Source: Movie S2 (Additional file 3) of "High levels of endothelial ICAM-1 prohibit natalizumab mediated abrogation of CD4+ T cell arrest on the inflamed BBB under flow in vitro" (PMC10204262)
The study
The authors perfuse human T cells over laboratory models of the human blood-brain barrier and test how antibodies that block integrins on the T cells, including the multiple sclerosis drug natalizumab (anti-α4-integrin), affect their interaction with the endothelium.

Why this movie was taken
It compares treatments on one model, a monolayer of human brain microvascular endothelial cells (HBMEC) stimulated with TNFα and IFNγ. The perfused cells are human CD4+ Th1* cells labelled with CMFDA (green); phase contrast (grey) is overlaid. Three panels, top to bottom: T cells pretreated with isotype control antibody; bivalent natalizumab (bNTZ); bNTZ plus a β2-integrin blocking antibody. The yellow arrow gives flow direction (right to left). Recording lasts 9 min, one image every 10 s: 4 min of accumulation at low shear (0.1 dyn/cm²), then 5 min at physiological shear (1.5 dyn/cm²). Clock in minutes:seconds. Scale bar 100 µm.

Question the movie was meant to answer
How do the T cells interact with the endothelial layer under flow, and does the number that stay attached differ between the three treatments?

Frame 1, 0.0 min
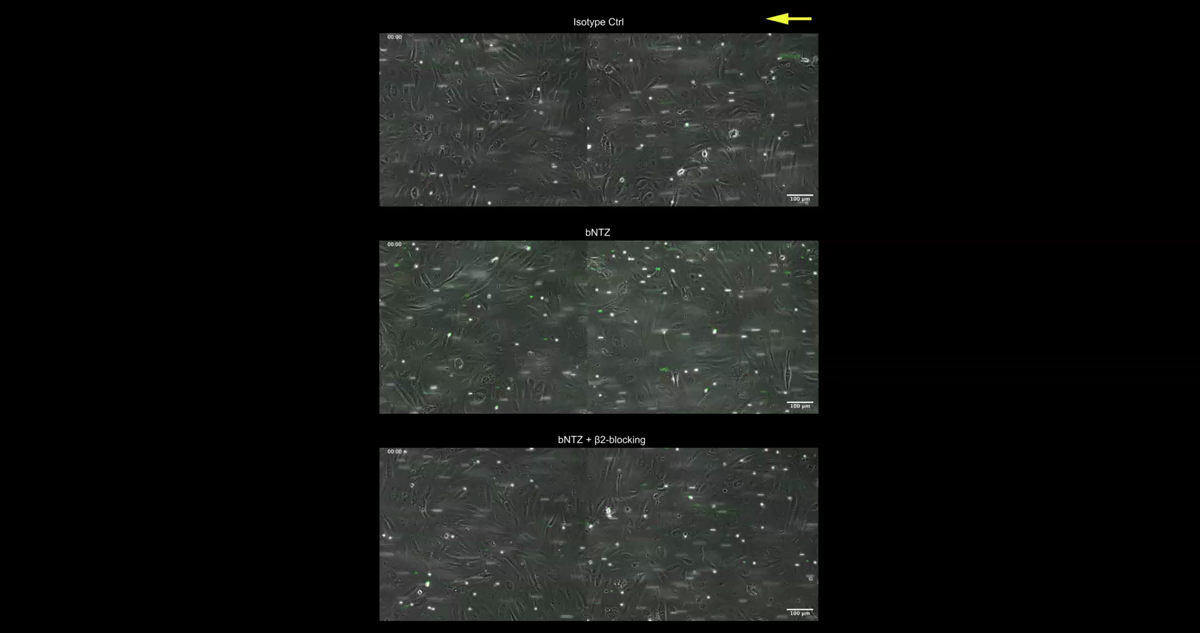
Human Th1* cells are beginning to settle from flow onto an inflamed brain endothelium, the first step by which T cells would leave the blood for the brain. The HBMEC form a layer of elongated, closely apposed cells. In other endothelial work, TNFα and IFNγ raise VCAM-1 and ICAM-1, the ligands for the T cell integrins α4β1 and LFA-1 (αLβ2). Typically a T cell is captured, may roll, and then arrests when chemokine or other signals activate its integrins; it later polarizes and crawls. Natalizumab should remove the α4 contribution, and adding β2 blockade should remove LFA-1 as well, so the experiment asks which integrin bonds hold cells once drag rises 15-fold.

At this moment, under 0.1 dyn/cm², T cells are already in contact with or close to the endothelium in all three conditions. Compact, round, phase-bright cells are stationary or slow, while streaks along the flow axis are cells travelling during the exposure. Some CMFDA signals lie apart from a bright cell body, probably because those cells moved between the two exposures. Neither blocking treatment visibly prevents this early contact, but at such low drag, contact says little about bond strength, and a single frame cannot separate firm arrest from slow rolling.

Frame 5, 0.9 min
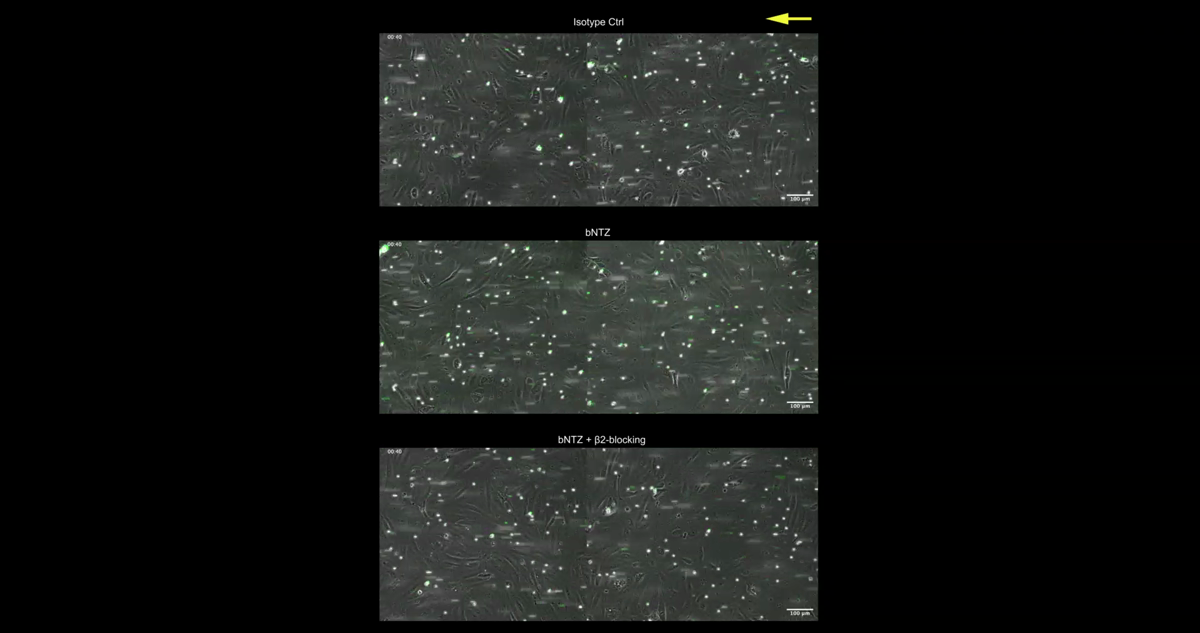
By 40 s on the movie's clock, Th1* cells are building up on the inflamed HBMEC in all three conditions, as low drag lets them sediment and spend time within bonding distance of the endothelium. Compact, bright cells have become clearly more numerous, while streaks show that others still travel with the flow.

Some contacts are already durable: individual CMFDA-labelled cells in the isotype and natalizumab conditions hold the same spot for about 30 s, so these are arrested rather than rolling. In natalizumab-treated cells, LFA-1 binding ICAM-1 probably supplies that grip. Many other cells change position between images, consistent with slow rolling, brief tethers or drifting near the surface.

Cells also accumulate with both α4 and β2 blocked, so early contact does not require both integrins to be available. Settling, selectin-type tethers or residual integrin bonds could explain this. Most cells remain round, without obvious polarization, and the differing numbers delivered make the treatments hard to rank before shear rises.

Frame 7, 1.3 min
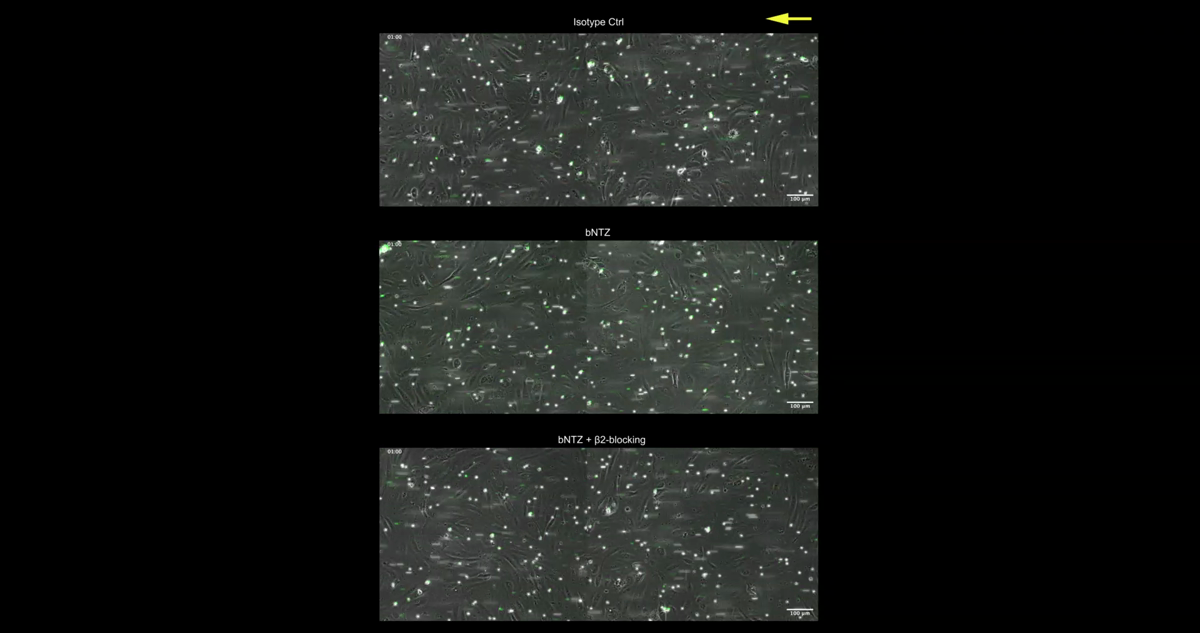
Th1* cells continue to accumulate at low drag, and the arrested cells now form a small lasting group within a larger, rapidly exchanging one. In the isotype and natalizumab conditions, several CMFDA-labelled cells keep their places from 40 s to 1:00, while many neighbours appear, vanish or streak past. About 40 cells per field have held one site for 20 s in each of these conditions, out of roughly 230. Natalizumab-treated cells can therefore still stop on this endothelium, which fits a grip through LFA-1 and ICAM-1, though the movie does not identify the bond.

Stationary contact is also possible with both integrin classes blocked, but only about 20 of some 200 cells in that condition hold position for the same 20 s. This is the first sign that passing contact turns into arrest less often when β2 is blocked too. Incomplete blockade, selectins, other adhesion molecules or nonspecific contact could be enough for those few when drag is this weak, so holding still is not proof of strong, integrin-mediated arrest.

The cells remain mostly round, with no clear spreading or crawling. Resistance to higher shear has yet to be tested.

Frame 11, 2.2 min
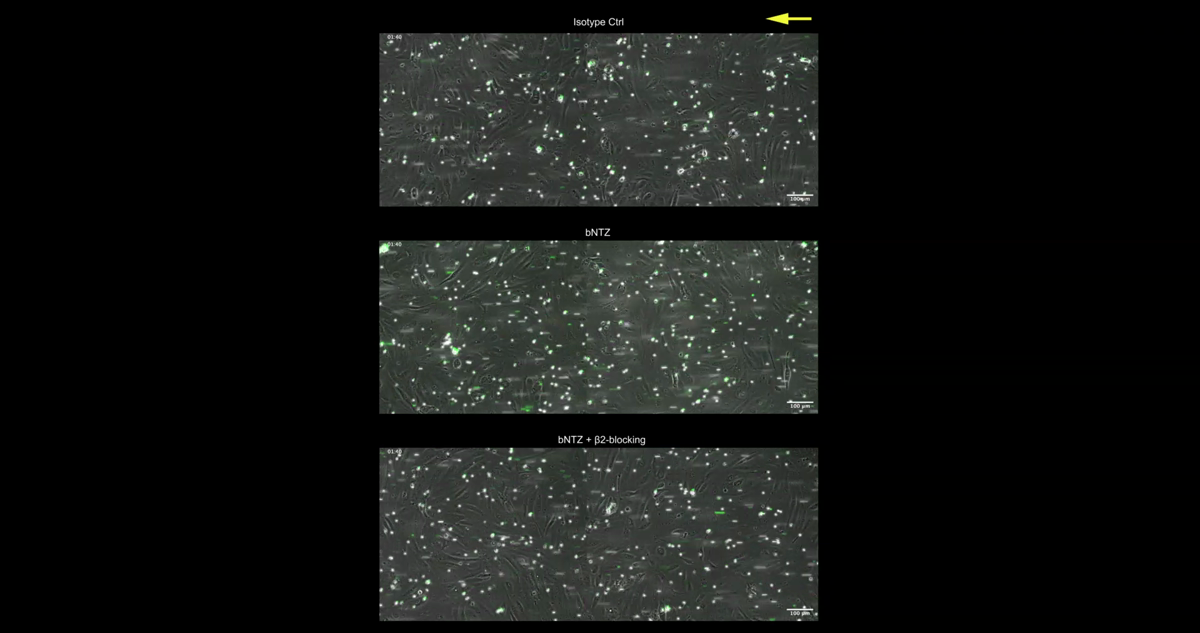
Th1* cells are still accumulating faster than they leave, because weak drag lets newly arriving cells settle beside those already arrested. Cells near the surface rise most with natalizumab, by about a third since 1:00, less with double blockade and only slightly in the control. α4 blockade is unlikely to improve binding, so that rise more probably reflects how many cells were delivered.

Arrest can be abrupt. A natalizumab-treated clump is carried downstream at 1:20, with its CMFDA signal ahead of its phase-bright body because it moved between exposures. By 1:30 it has stopped where that signal lay, and at 1:40 it remains there with more cells next to it. Cells in a clump may share several bonds or shelter each other, so this stop need not represent single-cell adhesion.

Retention at low drag now separates the treatments. About 60 isotype-treated and 60 natalizumab-treated cells have held a site for at least 20 s, but only about half as many doubly blocked cells, although the crowd of doubly blocked cells near the surface is as dense as the control's. Fewer of their contacts mature into arrest, probably because LFA-1 is unavailable. Most cells stay round.

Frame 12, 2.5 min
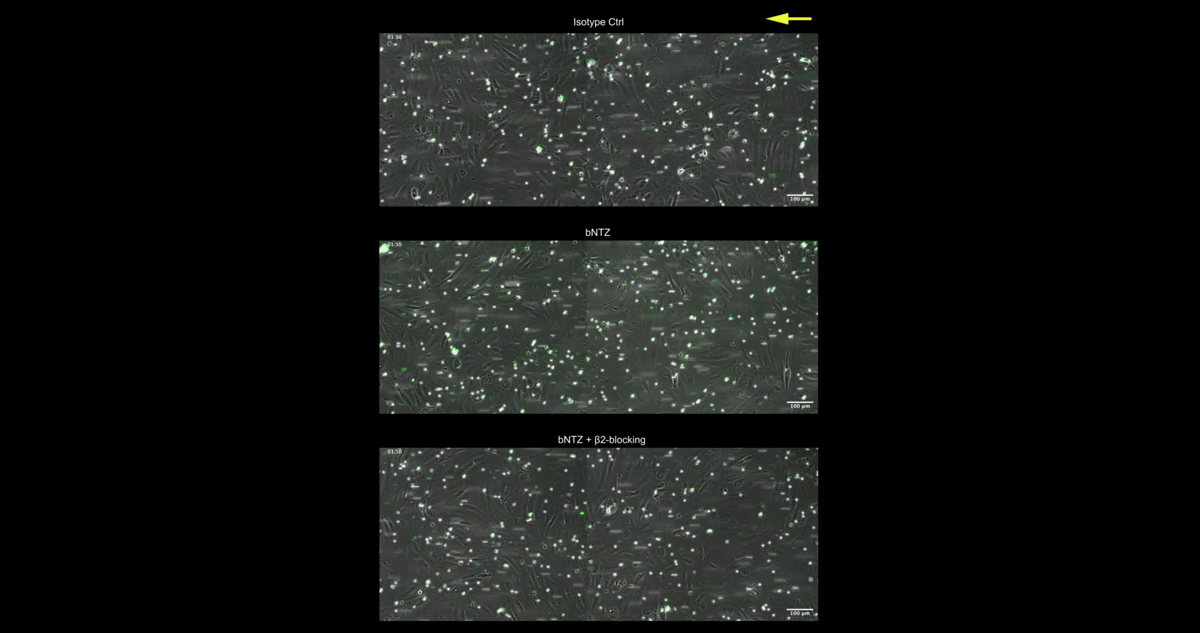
Th1* cells continue to exchange rapidly over the endothelium, while a smaller arrested group persists. The natalizumab-treated clump that stopped earlier shows both behaviours. Its CMFDA-bright core has now held its place from 1:30 to 1:50, but most of the cells that had gathered beside it at 1:40 are gone, leaving only a few. Those neighbours were probably loosely tethered, or were a passing aggregate briefly slowed by the core, so their arrival was not lasting recruitment. Detachment at such weak drag implies few or very short-lived bonds.

Elsewhere, many compact cells have changed position within 10 s in all three conditions, and streaks mark others still travelling. The arrested group stays put, and it remains about half as large with α4 and β2 both blocked as in the other two conditions. Natalizumab alone still matches the control, so the missing arrests probably depend on β2. Overall cell density has not clearly changed, and most cells remain round, without visible spreading or crawling.

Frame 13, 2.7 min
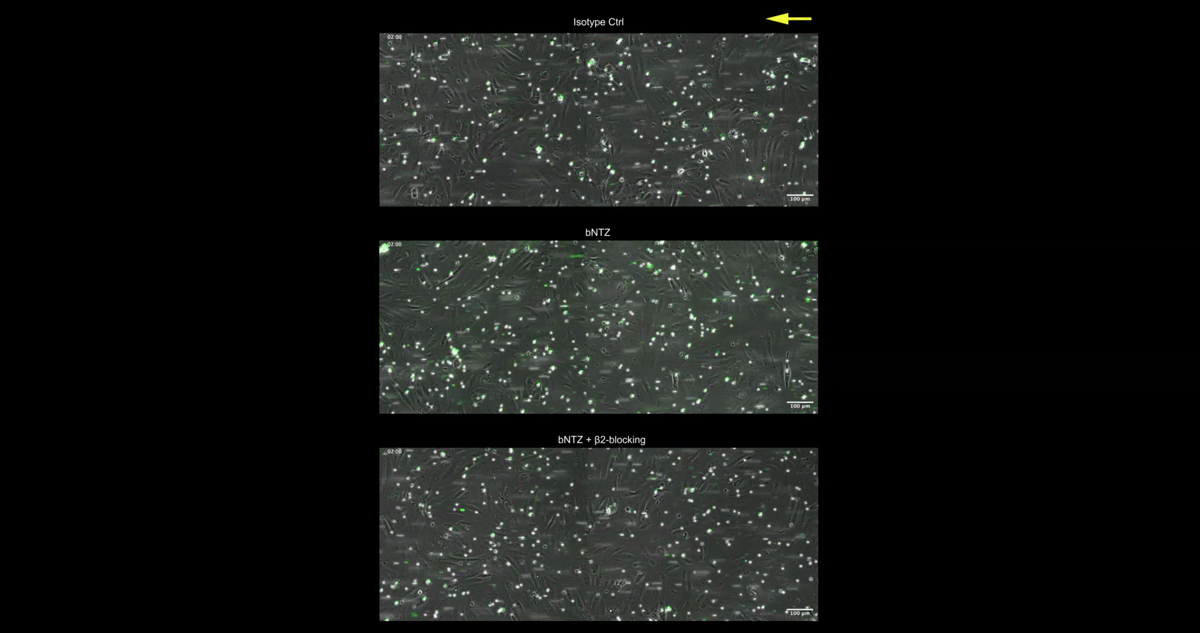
Th1* cells are still sorting into a minority that grip the endothelium and many that only pass close to it. In the natalizumab condition, the CMFDA-bright clump core has held its place from 1:30 to 2:00, and a smaller cluster upstream also stays put, so α4 blockade leaves some cells able to resist low drag for at least tens of seconds. More cells again lie beside and downstream of the core, while the dense group upstream of it has thinned. That group may have drifted past, although cells cannot be matched individually across 10 s. A freely carried cell near the wall would be expected to travel a few hundred micrometres in this time at 0.1 dyn/cm², so compact shape alone does not mean adhesion.

Roughly a quarter of the cells near the endothelium have now held one site for 20 s in the isotype and natalizumab conditions, against about a sixth with both integrins blocked, whose bonds remain unidentified. Overall numbers have not clearly changed, and polarization is not evident.

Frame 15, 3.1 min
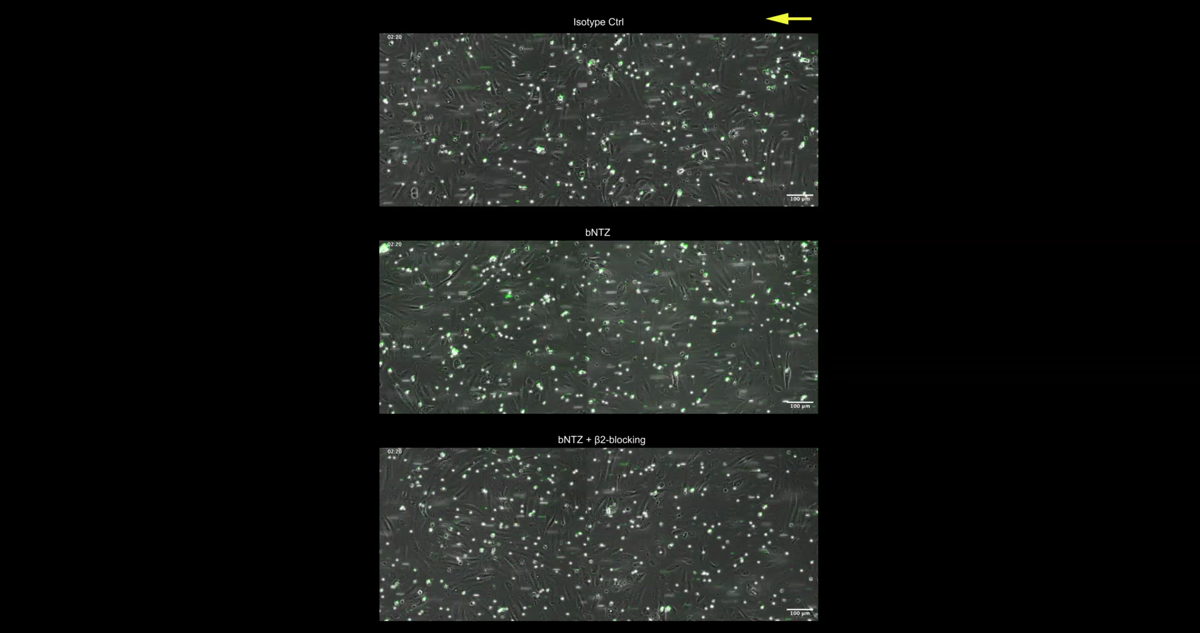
Low shear continues to split Th1* cells into a minority that grip the endothelium and many that are carried past it. In the natalizumab condition, the CMFDA-bright clump core has now kept its place from 1:30 to 2:20, and the smaller cluster upstream also persists, while the loose cells around the core have thinned again. That turnover supports the earlier reading that these neighbours were only briefly held or were drifting by.

A different natalizumab-treated aggregate lies farther upstream at 2:20. Its probable CMFDA signal is displaced about 150 µm downstream, so it was still travelling when its body was imaged. Whether it stops cannot be told yet.

Arrested cells keep increasing, to about 105 in the control, 85 with natalizumab and 60 with double blockade. Low-drag arrest therefore does not require both integrin classes to be fully available, but it is less frequent without them. Isotype-treated cells look slightly denser, but fluctuating delivery could explain this. Most cells stay round, without evident crawling.

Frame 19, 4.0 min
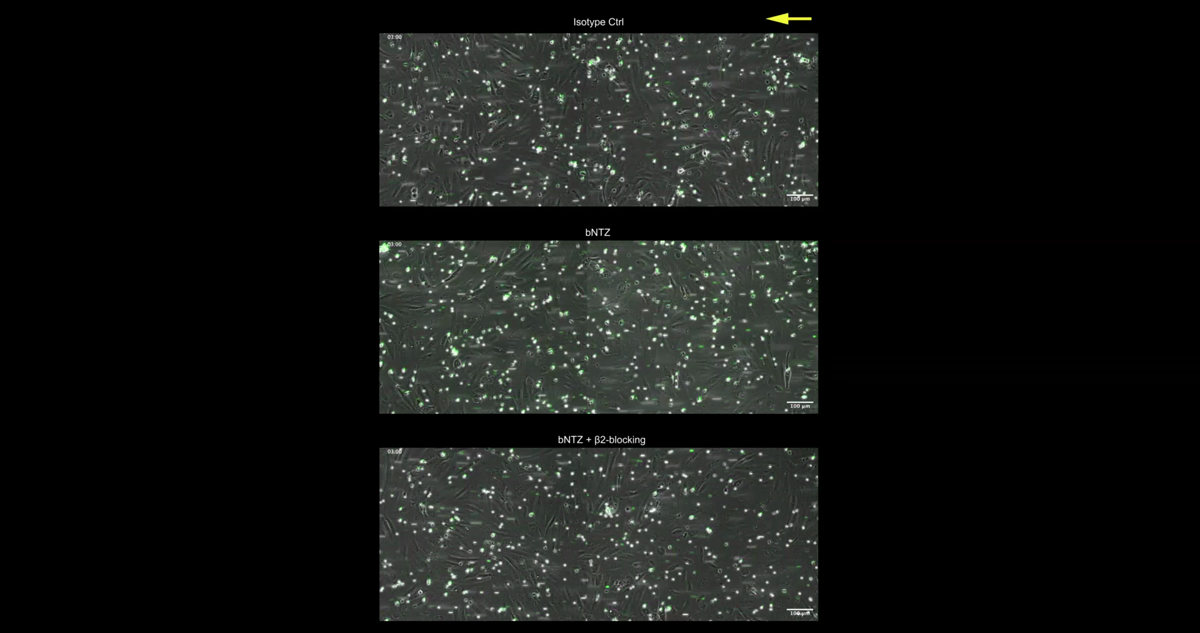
Low drag still lets Th1* cells turn passing contact into arrest. The natalizumab-treated aggregate that was travelling at 2:20 had stopped by 2:30, at the site where its displaced CMFDA signal lay, so it probably halted within seconds, between the phase and fluorescence exposures. It stays there through 3:00. It repeats the earlier clump's behaviour, and that clump's core has now held from 1:30 to 3:00. Several cells bonding at once, probably through LFA-1, may help an aggregate stop even with α4 blocked, although settling and slower near-wall flow could also contribute.

Around these anchors, most loose cells keep exchanging between images, so the crowd near the endothelium is still mainly transient. About a third of isotype- and natalizumab-treated cells have kept their sites for 20 s or more, but only about a fifth of doubly blocked ones. The crowd has grown by some 13–15% in all three conditions since 2:20, so delivery continues at a similar pace in each. Most cells remain round, with no clear crawling, and the stronger shear has not yet begun at 3:00.

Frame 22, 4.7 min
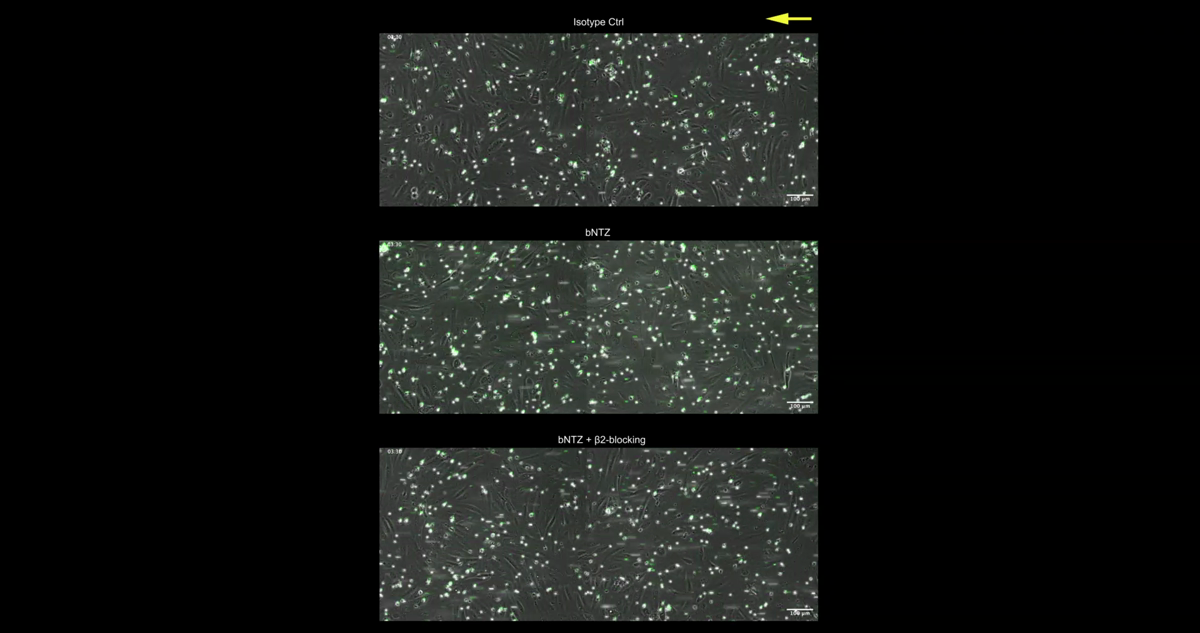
Arrest is still accumulating beneath the exchanging layer of Th1* cells, and it does so unequally. By 3:30 about half of the isotype-treated cells near the endothelium have held one site for at least 20 s, roughly a third of the natalizumab-treated ones, but little more than a quarter with α4 and β2 both blocked. In absolute numbers natalizumab stays close to the control, about 135 against 160, while doubly blocked cells reach about 95. Longer low-drag contact is therefore possible without full use of either integrin class, perhaps through other adhesion molecules, residual bonds or settling, but it is rarer.

With natalizumab, another small aggregate stopped by 3:10 and holds its place through 3:30, while the earlier clump core keeps the site it has held since 1:30. Loose cells crowded beside that core at 3:10 but had mostly gone by 3:20, so a firmly held cluster still does not secure its neighbours.

In the isotype control, streaks become scarcer and shorter by 3:30. Fewer cells may be arriving, or flow there may have slowed, which would inflate its held fraction. Streaks persist in the other conditions, and mass detachment is not evident, so bond strength remains untested at higher drag.

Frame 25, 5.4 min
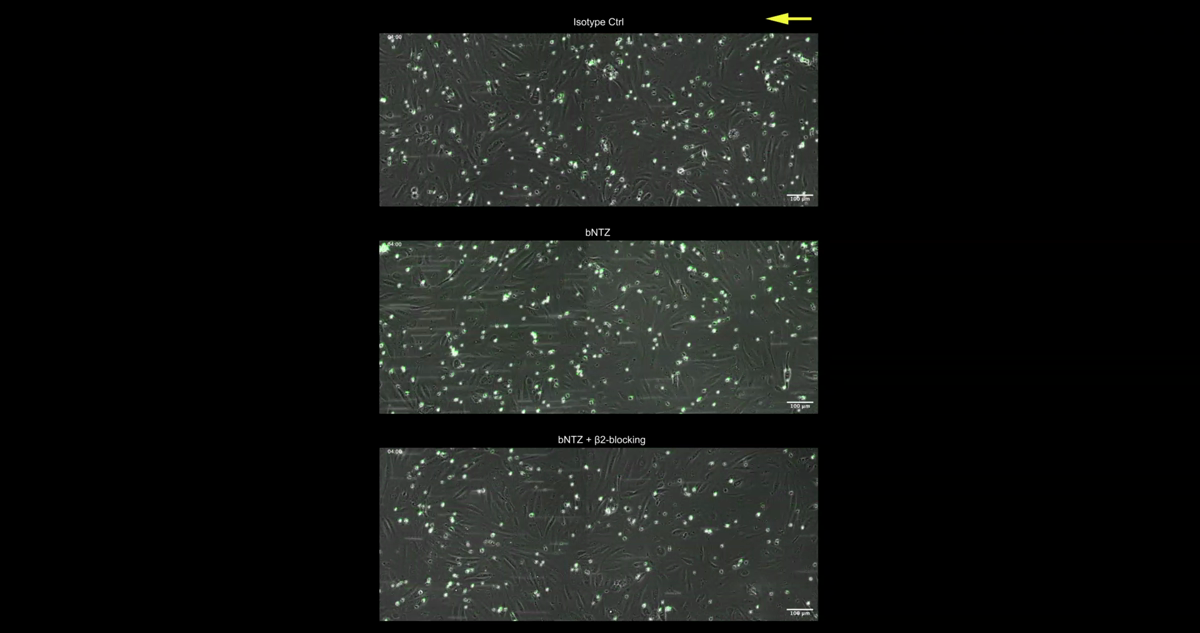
The rise in shear appears to have just begun, and it is separating Th1* cells that hold the endothelium from those that only hovered or were weakly tethered. The crowd persists through 3:50. By 4:00 it has fallen by about half with natalizumab and slightly more with double blockade, but by only about a fifth in the isotype control. At the same time, streaks lengthen severalfold in the two antibody-blocked conditions, and a few long ones appear in the control, so cells in transit are moving faster. Loss within one 10 s step supports the earlier view that many compact cells had few or no load-bearing bonds. The control loses least partly because its passing layer had already thinned since 3:10, so the fraction lost is not a clean measure of bond strength.

With natalizumab, the clump core held since 1:30 and other small clusters stay in place, so their grip survives at least the first increase in drag without α4, probably through LFA-1. Doubly blocked cells are now the sparsest, although just before the rise they crowded the surface more densely than the control. Short supply therefore does not explain their deficit. Only seconds of stronger flow have passed, and survivors may still detach.

